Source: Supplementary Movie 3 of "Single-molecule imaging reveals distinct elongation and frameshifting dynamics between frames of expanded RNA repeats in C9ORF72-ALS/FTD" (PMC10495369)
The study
The authors image translation of single reporter mRNAs in live human U-2 OS cells to ask how GGGGCC repeats, expanded in ALS/FTD, are translated in different reading frames, including whether ribosomes change frame.

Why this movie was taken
It shows the control reporter for the two-colour frameshift assay. The mRNA encodes an AUG-started HA-tag, then stop codons in all three frames, no GGGGCC repeats, then SunTag without AUG in the +1 frame. Red: RNA (MS2 label, stdMCP-RFP). Magenta (HA): HA-tag peptide, bound by a HaloTag-fused antibody fragment. Green (ST): SunTag peptide, bound by scFv-sfGFP, which is also present unbound. A peptide spot coinciding with an RNA spot is read as a translation site. The assay tethers RNA to the cell membrane. Left: merge; right: single channels, apparently of the boxed area. Green and magenta taken every 5 s, red every 15 s; printed clock 00:00 to 10:00 (min:s). Scale bar length not available.

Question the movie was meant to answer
Which peptide signals, if any, coincide with single RNAs over time?

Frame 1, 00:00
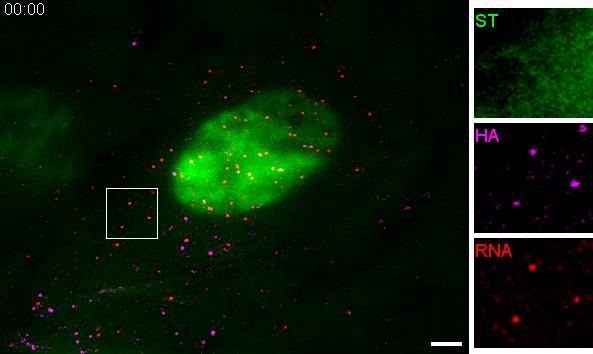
In this U-2 OS cell, ribosomes are probably already translating the HA frame on single reporter mRNAs, while SunTag output is not detectable in the boxed area. Ribosomes start at the AUG, and antibody fragments bind the HA epitopes as they leave the exit tunnel, so a translated mRNA carries a cluster of labelled nascent chains. The stops in all three frames should then release ribosomes before SunTag. Making SunTag would require them to pass the stops and change frame, or to initiate downstream without an AUG. With no GGGGCC repeats, this control measures that background.

All three clear RNAs in the box have an HA spot at or very near their position, with unequal brightness, probably reflecting different nascent-chain loads. A fourth HA spot at the box corner lacks a comparably bright RNA, so it could be released peptide or a poorly labelled mRNA. The scFv-sfGFP is only diffuse in the box, which fits unbound probe, and it is concentrated in the nucleus. RNA spots overlapping that nuclear pool therefore cannot be counted as SunTag translation sites from the merge. One frame cannot separate sustained translation from chance overlap; persistence and shared movement over time will test that.

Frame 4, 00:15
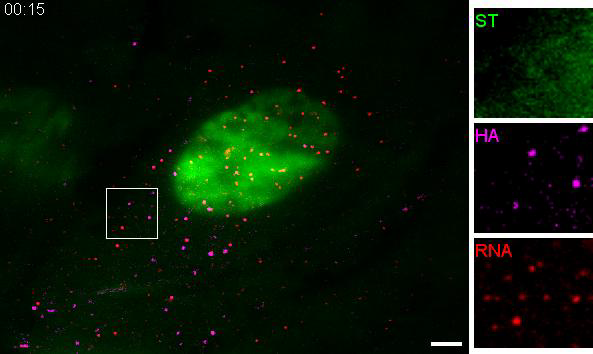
The three boxed mRNAs still carry HA peptide 15 s later, which makes ongoing HA-frame translation more likely than chance overlap. Each HA spot has stayed with its RNA, and the lowest pair made the same tiny shift. A freely diffusing peptide would probably have left in this time, whereas nascent chains are held through ribosomes to the membrane-tethered RNA. This is only one new comparison, since the HA and RNA images appear unchanged until 00:15. The weaker HA signal on the lowest RNA could reflect fewer nascent chains or a slight focus change.

Several dimmer RNA spots now appear in the box, mostly without a clear HA partner. They are probably RNAs drifting into focus, perhaps untranslated, although background stdMCP-RFP is possible; 15 s is too short to infer new transcription. The corner HA spot persists without a bright RNA. The scFv-sfGFP in the box remains diffuse and forms no spot on any HA-positive RNA, so SunTag-frame translation is still undetected there.

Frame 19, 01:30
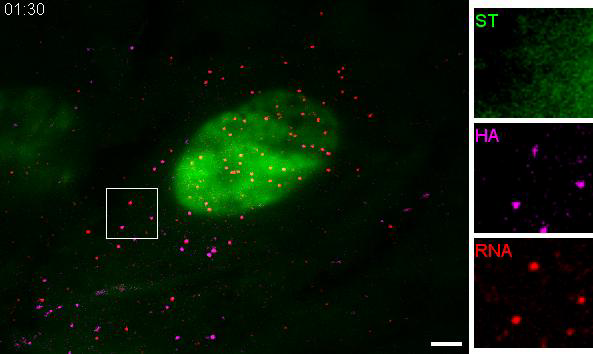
Ribosomes are probably loading onto the lowest boxed mRNA, while all three mRNAs keep their HA peptide for another 75 s. HA on the lowest mRNA about doubles between 00:15 and 01:30, rising in each successive image, while its RNA brightens only by about a tenth. A steady gain of peptide with little gain in RNA fits new initiation adding nascent chains, and refocusing alone would not explain it. HA on the upper mRNA ends weaker and elongated although its RNA has become brighter; motion or fewer chains could do this, and it is not evidence that translation stopped. The upper and nucleus-side pairs make small shifts with RNA and HA together, as expected if nascent chains are held on a tethered mRNA, which further weakens chance overlap.

The corner HA spot fades after about 00:50 and is gone, consistent with released peptide or a complex leaving the focal plane. A new HA spot at the box edge overlaps only a faint RNA signal, so it is a tentative site. Most dim RNAs flickered and are now lost, which favours transient, mobile RNA or background over stable tethered mRNAs.

The boxed scFv-sfGFP remains diffuse, so SunTag translation is still undetected there.

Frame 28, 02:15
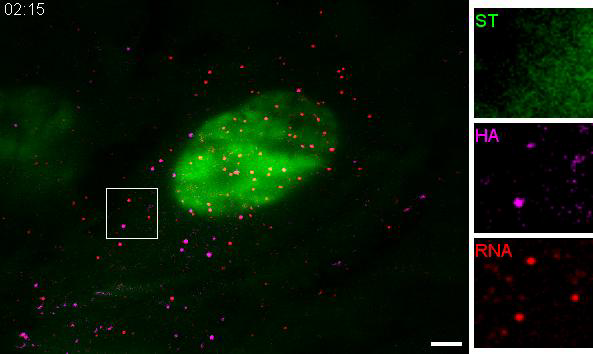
The nucleus-side mRNA has lost most of its nascent HA peptide while its RNA remains, so the three boxed mRNAs no longer behave alike: the lowest still carries the brightest HA spot and the upper one only a weak spot. HA on the nucleus-side mRNA is clear in the 02:00 image and down to a trace, about a fifth, in the next one at 02:15. Its RNA keeps about nine-tenths of its brightness, so the whole complex has probably not left focus. The peptide images shown are 15 s apart, long enough for a last few ribosomes to reach the stop codons and release their chains, so a lull in initiation is a good explanation. A brief displacement or blurring of the peptide is still possible. Reappearance on the same RNA would argue against a lasting stop.

A separate HA spot that arrived nearby by 02:00 is now a smear without a matching bright RNA, suggesting mobile peptide or moving complexes. The tentative edge site has also gone by 02:00, so it remains unconfirmed. The boxed scFv-sfGFP forms no spot on any of these RNAs, leaving SunTag translation undetected.

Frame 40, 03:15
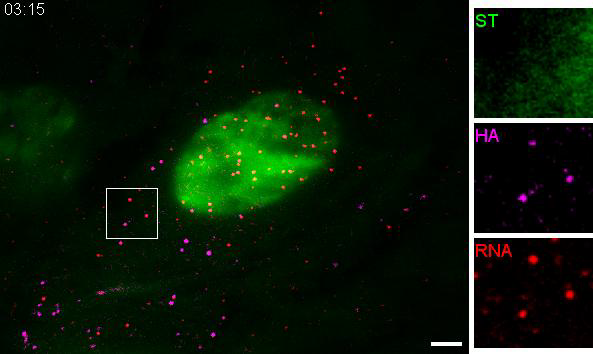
The nucleus-side mRNA has regained its HA peptide, so its earlier loss did not mark a lasting stop in translation. A weak HA signal grows at this RNA from 02:30 and is a compact spot again at 03:15, more than four times its 02:15 level, while the RNA itself brightens only by about a fifth. A gradual return over about a minute on an RNA that stayed visible fits ribosomes reloading after a lull and building up nascent chains. Refocusing would have brightened the RNA as much, though capture of a passing peptide could contribute.

HA on the upper mRNA brightens around 02:45, then weakens again while its RNA stays clear, probably reflecting modest changes in ribosome load or focus. The lowest and nucleus-side mRNAs move toward each other, each with its HA, supporting physical linkage. The neighbouring HA smear moves without a bright RNA and is gone by 03:00, as expected for mobile peptide.

The scFv-sfGFP stays diffuse in the box, so renewed HA translation brings no detectable SunTag output.

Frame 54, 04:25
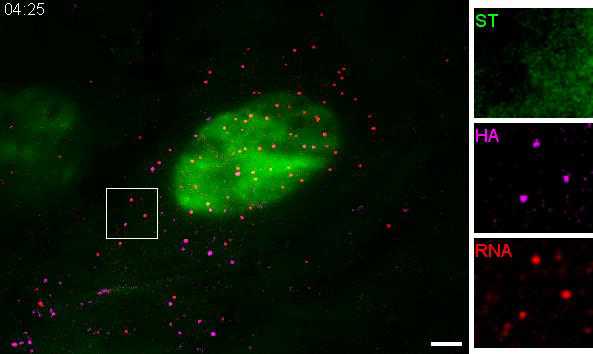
Ribosomes are probably still being replaced on all three boxed mRNAs, because each RNA again carries HA peptide after more than four minutes. In other reporters ribosomes move about 2–6 amino acids per second [PMC13090027], so one round through an HA-tag region should probably finish sooner. Repeated initiation therefore explains this persistence best, although stalled ribosomes or retained peptide are not excluded. The nucleus-side mRNA has kept HA since its recovery, further weakening a lasting stop.

The upper and nucleus-side mRNAs shift in opposite directions, each with its HA spot, which stage drift cannot explain and which strengthens physical linkage. Their HA intensities fluctuate modestly. The lowest RNA dims by about a third between 03:30 and 04:15 while its HA stays bright, so its peptide load has not visibly fallen; a small change in height or fewer bound stdMCP-RFP molecules could dim the RNA first, and these images cannot tell which. An HA smear near the box's lower edge at 04:00 is gone by 04:15, like mobile peptide.

The scFv-sfGFP remains diffuse at all three RNAs, so sustained HA translation still brings no detectable SunTag synthesis.

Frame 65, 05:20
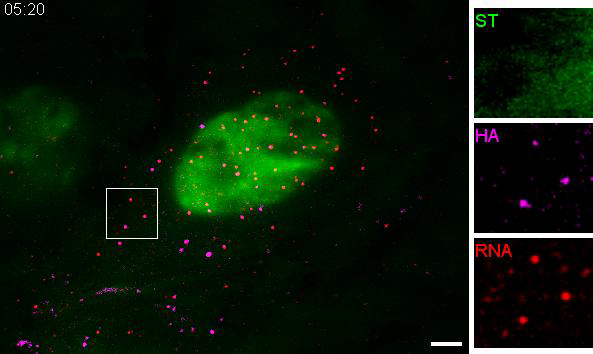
The three boxed mRNAs probably continue HA-frame translation, since each RNA still carries HA peptide at 05:20, nearly another minute on. The lowest mRNA fluctuates most, and its RNA and HA do so together: between 04:15 and 04:45 both fall to roughly half or a little more, and by 05:15 both are bright again as the pair shifts. A loss of ribosomes would dim the peptide and leave the RNA, so reversible movement of the whole complex partly out of focus explains this best. It also favours motion over coat-protein loss for the RNA dimming that began before 04:25. At 05:15 the HA spot also has a small lateral extension, perhaps a second peptide passing nearby.

HA on the upper mRNA drops by about half at 04:30 and stays weaker while its RNA remains strong, perhaps reflecting fewer loaded ribosomes. A small HA smear in the 05:00 image has no matching bright RNA and is gone by 05:15, like mobile peptide.

The scFv-sfGFP remains diffuse, with no SunTag spot at any of these RNAs.

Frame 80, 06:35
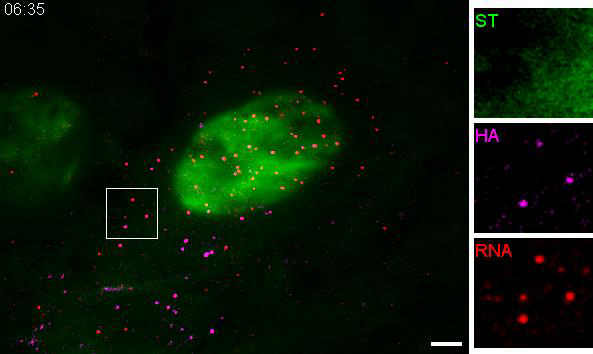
Ribosomes are probably still translating the HA frame on the same three mRNAs, each of which keeps its HA peptide through 06:35. The upper and nucleus-side mRNAs shift slightly toward the nucleus with their HA while the lowest pair barely moves, so stage drift is unlikely and physical linkage remains the better reading. HA on the upper mRNA is faint and smeared at 06:00–06:10, compact at 06:20 and weak again at 06:35, while its RNA stays clear; a low, fluctuating ribosome load could do this, but motion blur is also plausible. The lowest mRNA's HA extension is gone by 05:30 and returns briefly at 06:20, favouring motion or a passing peptide over new initiation.

A fourth RNA is evident just above the lowest one at 05:45, is lost at 06:00 and is back at the same place from 06:15 to 06:35, never with a clear HA partner. It may be an untranslated mRNA moving in and out of focus, and it argues against RNA signal simply bleeding into the HA channel.

The scFv-sfGFP forms no spot on any of the four RNAs, so SunTag synthesis remains undetected.

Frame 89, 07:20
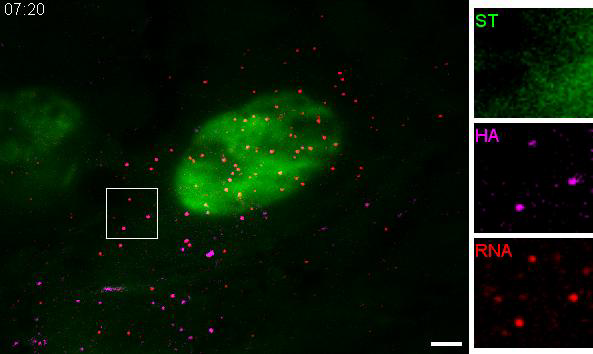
Ribosomes probably continue to make HA peptide on the same three mRNAs, each of which still carries its HA spot at 07:20. The upper and lowest mRNAs have moved away from the nucleus while the nucleus-side one has moved slightly toward it, each with its HA. Independent movement of this kind again favours nascent chains held on individually tethered RNAs.

HA loads do not vary in step: at 06:50 the upper HA is brighter while the lowest is dimmer, and by 07:20 the upper is weak again and the lowest bright. A whole-field focus change would not do this. On the upper mRNA, HA falls by half between 06:45 and 07:00 while the RNA keeps its brightness, so ribosomes may have finished there faster than new ones loaded, though local motion could contribute. The nucleus-side HA spot gains a smear at 07:20, perhaps passing or departing peptide.

The fourth RNA is gone by 06:45, so it was probably a mobile RNA and is weak evidence for a stable untranslated mRNA. Another RNA beside the upper one comes and fades without a matching HA spot.

SunTag still forms no spot on any boxed RNA.

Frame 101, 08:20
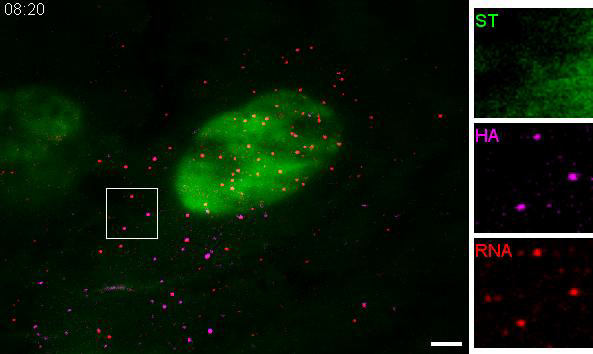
Ribosomes probably keep translating the HA frame on the same three mRNAs, and the nucleus-side one seems to gain nascent chains. Its HA is stronger from 07:30 through 08:10, then falls by 08:20. Its RNA does not brighten with its HA, which favours extra nascent chains over refocusing, though a second peptide nearby could add signal. This rise also weakens my suggestion that the smear at 07:20 was departing peptide. The upper HA stays weak and then becomes brighter and more compact at 08:20. The lowest HA spot dims by about a quarter and elongates at 07:45–08:00, but its RNA dims by almost as much, so motion or a small focus change explains this better than lost ribosomes.

The upper mRNA moves farthest, with its HA, while the lowest pair barely shifts, so physical linkage remains the best reading. Two fainter RNAs away from the nucleus are present from 08:00 to 08:20 without clear HA, so they may be untranslated.

The scFv-sfGFP stays diffuse even where HA is strongest, leaving SunTag translation undetected.

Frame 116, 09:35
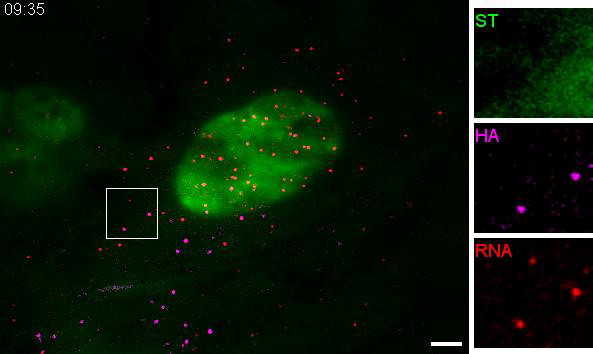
The upper mRNA is losing its HA peptide, while ribosomes probably keep translating the HA frame on the other two. Its HA spot is still clear at 08:45, elongated at 09:00–09:10, faint at 09:20 and undetectable at 09:35. Its RNA stays distinct through 09:20, so the early decline fits ribosomes finishing and releasing peptide without enough new initiation. By 09:35, however, the RNA has also dimmed and shifted, so motion or partial loss of focus could explain the final disappearance. Since the nucleus-side mRNA lost and regained HA earlier, this need not be a lasting stop.

The lowest mRNA recovers a compact HA spot by 08:30, and the nucleus-side spot elongates briefly at 09:20 but is compact again by 09:35; both remain with their RNAs. The two fainter RNAs seen at 08:20 are no longer evident by 08:45, which weakens my reading of them as stable untranslated mRNAs.

The scFv-sfGFP stays diffuse, with no SunTag spot on any of the three mRNAs.

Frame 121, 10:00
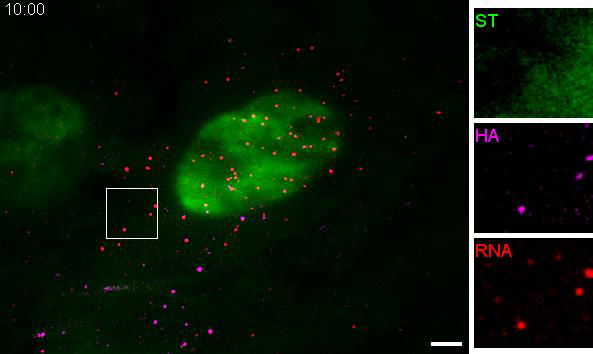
The upper mRNA has dropped out as a detectable HA-frame site, while ribosomes probably still translate the other two. Its RNA is no longer distinct by 09:45, and only a faint RNA lies at that place at 10:00, without HA. The mRNA may have moved out of focus, left its tether or been degraded, so its HA loss cannot be put down to ribosome run-off alone.

The nucleus-side HA spot weakens at 09:45 and again at 10:00, to about half its 09:35 level, while its RNA stays sharp, perhaps because fewer nascent chains remain. The lowest mRNA keeps compact HA to the end. At 10:00 a bright RNA at the nucleus-facing box edge coincides with HA. This RNA came in from the nucleus side, lying apart from the HA spot and without clear HA of its own at 09:45, while that HA spot was already at the box edge without a bright RNA. Their single overlap could be an encounter as easily as a new translation site.

Over ten minutes, the scFv-sfGFP never formed a spot on a boxed RNA. Without GGGGCC repeats, HA translation brought no detectable SunTag synthesis on these few mRNAs, although rare or weak events could escape detection.

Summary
In this control, ribosomes that start at the AUG make HA-tag, and the antibody fragment labels the nascent chains while they are still attached to the mRNA. Stop codons should then release the ribosomes before SunTag. Three boxed mRNAs carried HA at 00:00. From image to image each HA spot moved with its own RNA (correlation about 0.7–0.95) and hardly with the other two, as expected for nascent chains on separately tethered RNAs. Because HA persisted for minutes, repeated initiation is the best explanation, though stalled ribosomes are not excluded.

HA load fluctuated separately on each mRNA. It doubled on the lowest mRNA between 00:15 and 01:30. The nucleus-side mRNA fell to a trace of HA at 02:15 and regained it over the next minute while its RNA stayed visible. The upper mRNA's HA faded from about 09:00 and was undetectable at 09:35. Its RNA was no longer distinct by 09:45, so run-off cannot be separated from movement, untethering or decay. The lowest mRNA still had HA at 10:00, as did the nucleus-side mRNA, more weakly. The scFv-sfGFP remained diffuse in the box throughout.

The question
HA peptide coincides with single RNAs; SunTag does not, at any boxed RNA. The movie answers this clearly for HA and partly for SunTag. HA overlap is clear at 00:00 and 05:20, and shared movement, as at 07:20, makes chance overlap unlikely. At 02:15 one RNA carries only a trace of HA; at 10:00 two of the original three pairs remain. A further overlap at the box edge at 10:00 is seen once and may be a chance meeting.

SunTag spots would probably have shown: in the study's readthrough reporter, where SunTag is made, most RNAs carry a clear SunTag spot. In the merge, compact HA-positive sites below the nucleus show no more scFv-sfGFP than RNAs without HA. Still, weak or rare +1-frame synthesis could be hidden by unbound probe, and RNAs overlapping the bright nucleus cannot be judged from the merge. Without a repeat-containing reporter, this movie shows only the background.

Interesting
First, HA came and went on one mRNA and varied out of step on the others. Initiation may occur in bursts, as reported for SunTag reporters [PMC13090027]. Confidence is moderate: HA hardly followed RNA brightness on the upper and nucleus-side mRNAs, but on the lowest the two partly dimmed together, as around 04:45, so focus contributes. Three-dimensional imaging of many mRNAs, with harringtonine run-off, would test it.

Second, a small group of RNAs beside the nucleus, on the side away from the box, recurs from 02:15 to 10:00 with almost no HA: their signal in the merge matches RNA without peptide, whereas about three quarters of the spots below the nucleus carry HA. Some mRNAs may be long-lived but silent, or translation may differ by region. Confidence in the difference is moderate, in its cause low, because weak HA could be missed. Separate-channel tracking across many cells, with puromycin controls at the HA-positive sites, would help.

Third, an elongated HA patch in the cytoplasm below the box is there from 00:00, brightest around 06:30–07:15, without a matching compact RNA. It also carries steady scFv-sfGFP and lies along a faint band of it, unlike the compact HA sites. Both probes may therefore gather nonspecifically on a fibre, fold or dense structure, or the structure may fluoresce by itself; HA peptide confined there is less likely. Confidence in the patch is good, in its cause low. Organelle and cytoskeleton markers, unlabelled cells and probe-only cells would distinguish these.

